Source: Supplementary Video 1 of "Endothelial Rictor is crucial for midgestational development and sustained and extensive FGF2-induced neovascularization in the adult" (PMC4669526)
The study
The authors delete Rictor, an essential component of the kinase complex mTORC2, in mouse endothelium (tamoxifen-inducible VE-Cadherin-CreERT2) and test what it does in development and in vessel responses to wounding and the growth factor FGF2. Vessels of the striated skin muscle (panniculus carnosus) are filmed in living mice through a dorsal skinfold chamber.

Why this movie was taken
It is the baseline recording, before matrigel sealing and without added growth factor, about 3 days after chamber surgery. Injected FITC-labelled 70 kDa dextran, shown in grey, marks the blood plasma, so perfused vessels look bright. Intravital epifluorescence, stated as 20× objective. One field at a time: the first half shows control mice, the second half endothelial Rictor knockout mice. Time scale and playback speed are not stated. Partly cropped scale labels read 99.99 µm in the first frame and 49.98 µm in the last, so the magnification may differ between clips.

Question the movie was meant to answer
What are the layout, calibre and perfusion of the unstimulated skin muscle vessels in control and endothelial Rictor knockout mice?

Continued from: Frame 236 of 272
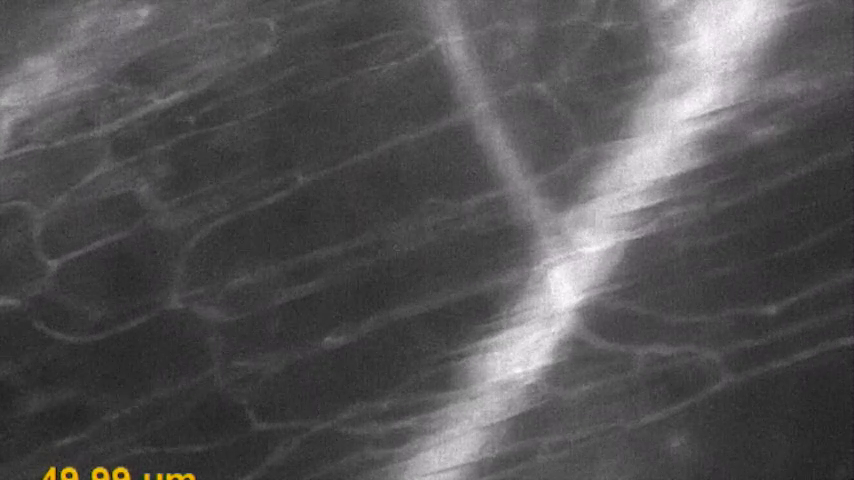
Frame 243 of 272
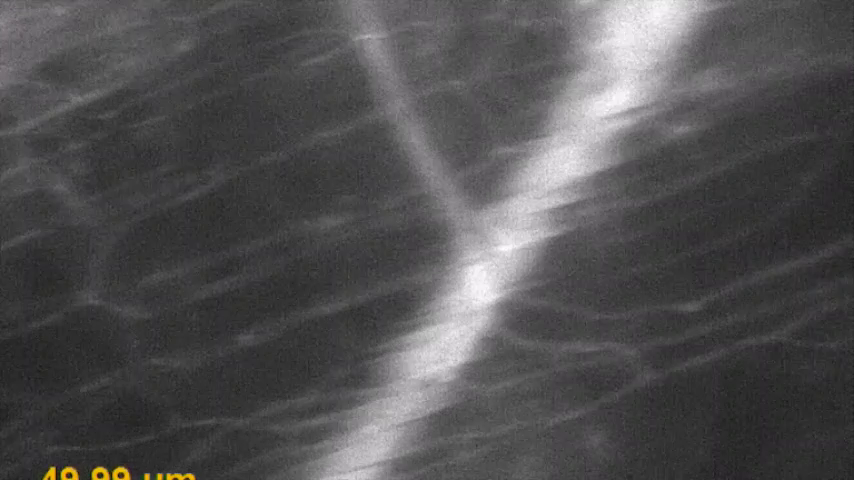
The knockout bed keeps the same vessel layout and calibre, and blood still moves in its fine capillaries. In the lower straight capillary on the near side, plasma columns continue to travel toward the broad vessel. On the far side, a brighter stretch in a fibre-aligned capillary probably moves inward too, toward a bend near that vessel. Streams approaching from both sides make the broad vessel more likely a collecting venule, although its glow hides the actual openings.

The whole bed drifts slowly and then slides faster, and fine capillaries on both sides soften together, including the limb at the shared junction. That shared dimming is motion and focus, since it has no order along any vessel, unlike the travelling columns.

On the far side, two capillaries emerge from the broad vessel's edge close together. One curves back to join the fibre-aligned neighbour at that bend and stays labelled throughout. Another capillary crosses the narrower vessel and continues beyond it, so it probably lies at a different depth.

The glow still does not spread into the muscle, so there is no visible sign that plasma is leaking from this Rictor-deficient network.

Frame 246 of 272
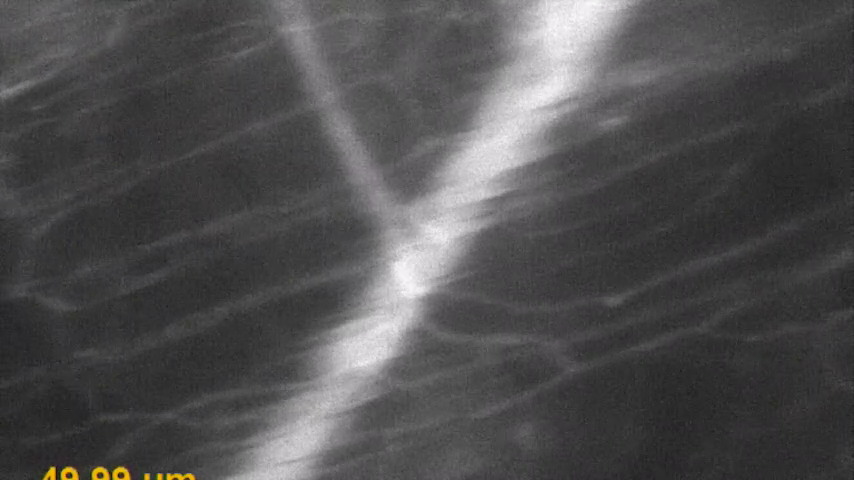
The knockout bed shows no new vascular response in these few frames: the broad vessel, its narrower branch and the capillaries move sideways together, keeping their angles, calibres and dextran filling. The fine streaks over the broad vessel soften and then sharpen again, which suggests a brief change of focus as the tissue slides and rocks rather than altered perfusion. The bright patch blurs and regains its edge with them, still fixed beside the junction, which keeps a gap in overlying muscle more likely than moving plasma.

On the far side, the two closely spaced capillaries stay labelled, and the lower one can be followed from the broad vessel's edge to its fibre-aligned neighbour. A bright point where the upper one bends travels with the tissue, so it is probably a bend or overlap rather than a passing plasma column. No haze spreads from the vessels, so this Rictor-deficient bed shows no visible leak. The interval is too short to add to the flow directions already seen in the capillaries, and flow inside the broad vessel itself remains unresolved.

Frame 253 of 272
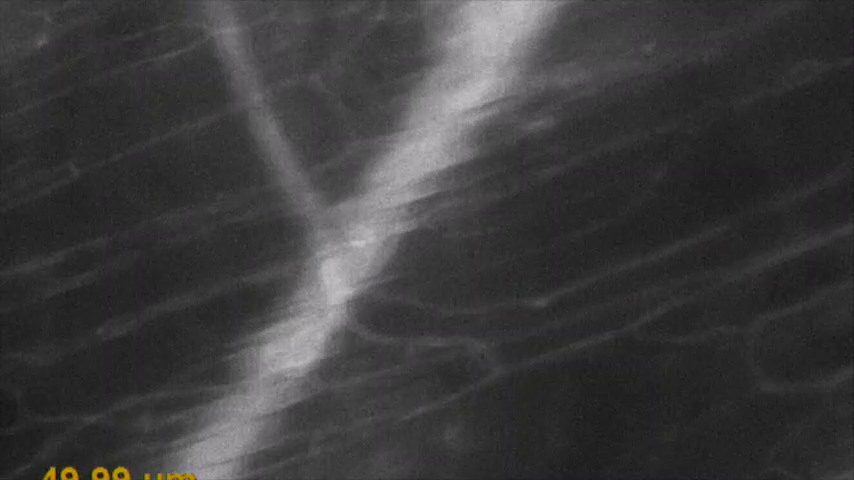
The knockout vessels hold their layout and calibre, and the overall dimming is not blood leaving them. The broad vessel, capillaries, muscle background and scale label all darken together, so this is the clip beginning to fade out, not falling perfusion or dextran clearance.

Flow in fact continues. In the lower straight capillary on the near side, a short, bright plasma column enters view and moves steadily along the vessel toward the broad vessel, keeping its length as the bed slides. It runs the same way as the earlier dashes there.

A rounded capillary link comes into view beyond the broad vessel, joining two fibre-aligned capillaries. Such cross-links give blood alternative routes along the muscle fibres, so the Rictor-deficient mesh appears interconnected here too.

The lower of the two closely spaced capillaries briefly shows a short side twig, while the fine capillary in the angle beside the narrower vessel sharpens again. Both then soften along with the muscle streaks, without any moving front. Changing focus therefore explains them better than sprouting or passing plasma. No haze spreads between vessels, although the fade would now make faint leakage harder to see.

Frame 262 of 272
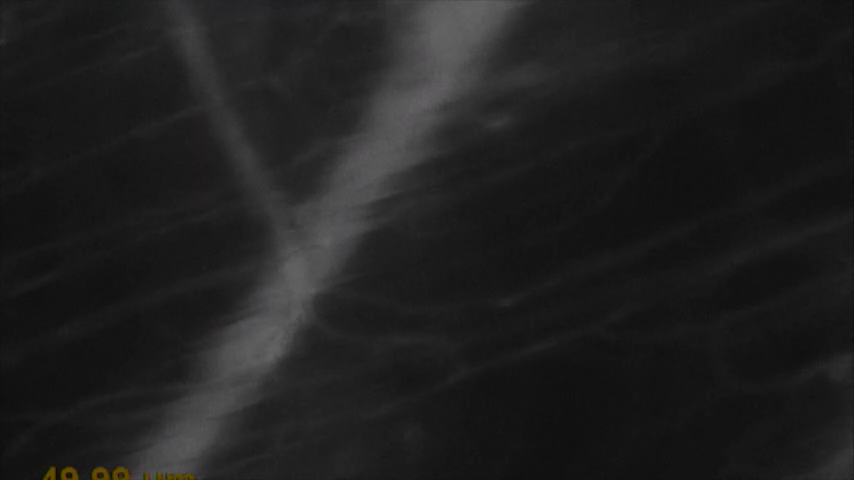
The knockout vessels show no response of their own as the recording fades out: the broad vessel, its side branch and the rounded capillary link keep their arrangement and calibre while the bed drifts on. Everything darkens together, so this says nothing about perfusion or dextran clearance.

Relative to the fading background, small bright stretches still move along the lower straight capillary toward the broad vessel, so capillary flow probably continues. Other fine capillaries soften and partly return without such order, which fits motion and focus. The patch beside the side branch almost merges with the rest of the broad vessel, which fits lost focus and contrast better than plasma moving away. Beyond the rounded link, a brighter, hazier structure enters, and the link's lower capillary reaches toward it. It may be another larger vessel serving this mesh, but any junction is unresolved.

Across the field surveyed, resting Rictor-deficient endothelium keeps a branched, dextran-filled network with moving blood and without visible leak. The controls do too, but these clips cannot establish equal calibre, density or flow, nor test the response to FGF2.

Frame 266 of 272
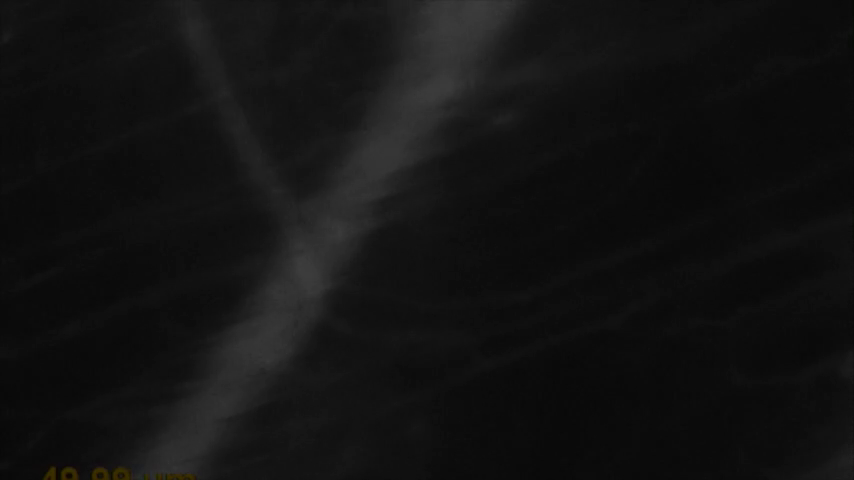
The knockout bed stays vascularly unchanged as the fade deepens. The broad vessel and its side branch keep their width and angle while the muscle drifts only slightly, and the loss of brightness across vessels and background together is not dextran clearance.

The fibre-aligned capillaries beyond the broad vessel, the rounded link and the two closely spaced capillaries all remain traceable once the general darkening is allowed for. The apparent dimming and return of one of them is therefore slight and best explained by focus and the weak signal; no vessel closes or refills here.

The brighter patch on the broad vessel, beside the side branch and close to the two closely spaced capillaries, persists in the same place. It is most simply the same gap in the overlying muscle as before, although a side branch partly crossing the broad vessel would look similar, so the tributary junction stays probable rather than proven. No spreading haze is visible, but faint leakage could no longer be detected.

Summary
Endothelial tubes in this skin muscle form a branching exchange network: wide vessels supply or drain fine capillaries that mostly run along the presumed muscle fibres, joined by cross-links. Dextran marks the plasma inside open vessels, so red-cell-rich stretches appear as gaps. In controls (to about frame 101), the trunk and fork stayed steady while blood passed in trains. A plasma column crossed one curved capillary from its far end (frames 42–57), entered a probable collecting venule (by about 75), and was followed by a gap and a second, dimmer column. Another gap ran along a slower capillary into a fork and on through the shared vessel (about 33–100). A dissolve (102–126) introduced the second bed, captioned Rictor knockout by frame 135. The bed slid by one way in steps, probably through stage movement. In the knockout, one gap was traced from a straight capillary (202) through a curved limb and junction to the oblique branch (about 236), so that branch drains. A neighbouring capillary flowed the opposite way, toward a broad vessel (222–262). Synchronous capillary fading mostly fitted motion or focus, and dimming after about frame 248 was a fade-out. Neither network visibly remodelled or showed spreading leak.

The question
The movie answers this partly. Both genotypes have branched, dextran-filled networks with fibre-aligned, cross-linked capillaries (control, frame 25; knockout, 177 and 236), and blood moves through capillaries in both (control, 42–100; knockout, 202–262). Large-vessel widths were steady within each clip, but cannot be compared between genotypes: the scale labels are cropped and differ (99.99 versus 49.99 µm), while both captions say 10x and the background says 20×. Playback speed is unknown, vessel density is unmeasured, most vessel identities are inferred, and there is one short clip per genotype. Resting knockout vessels are therefore open, organised and flowing here, but equality with controls is not shown. The muscle looks greyer in the knockout, but its vessels are brighter too, so this is not evidence of leak.

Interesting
1. Plasma columns and red-cell-rich gaps passed through capillaries in both genotypes, and in the control two arms of one fork ran at clearly different speeds (26–100). Endothelial Rictor might affect red-cell sharing at forks. Confidence is good for intermittent contents in both, and nil for a genotype difference. Test: label red cells and film fixed fields at high speed, measuring flux and capillary haematocrit.

2. Neighbouring knockout capillaries along the same fibres flowed in opposite directions, one toward the oblique branch (202–236) and one toward the broad vessel (222–262). The mesh may be drained on both sides, with its feeding arteriole not identified. Confidence is good for the directions, low for the plumbing. Test: label arterioles and venules, take confocal depth stacks, and map direction in every capillary in both genotypes.

3. Both beds rock rhythmically, about every 7 frames in the control and 6 in the knockout, probably with breathing. In the knockout, image sharpness varied with this motion while the bed was otherwise still (178–206), which would explain much of the capillary fading. Confidence is good for the rhythm, moderate for the cause. Test: record breathing with the video; it would also help fix the time scale.

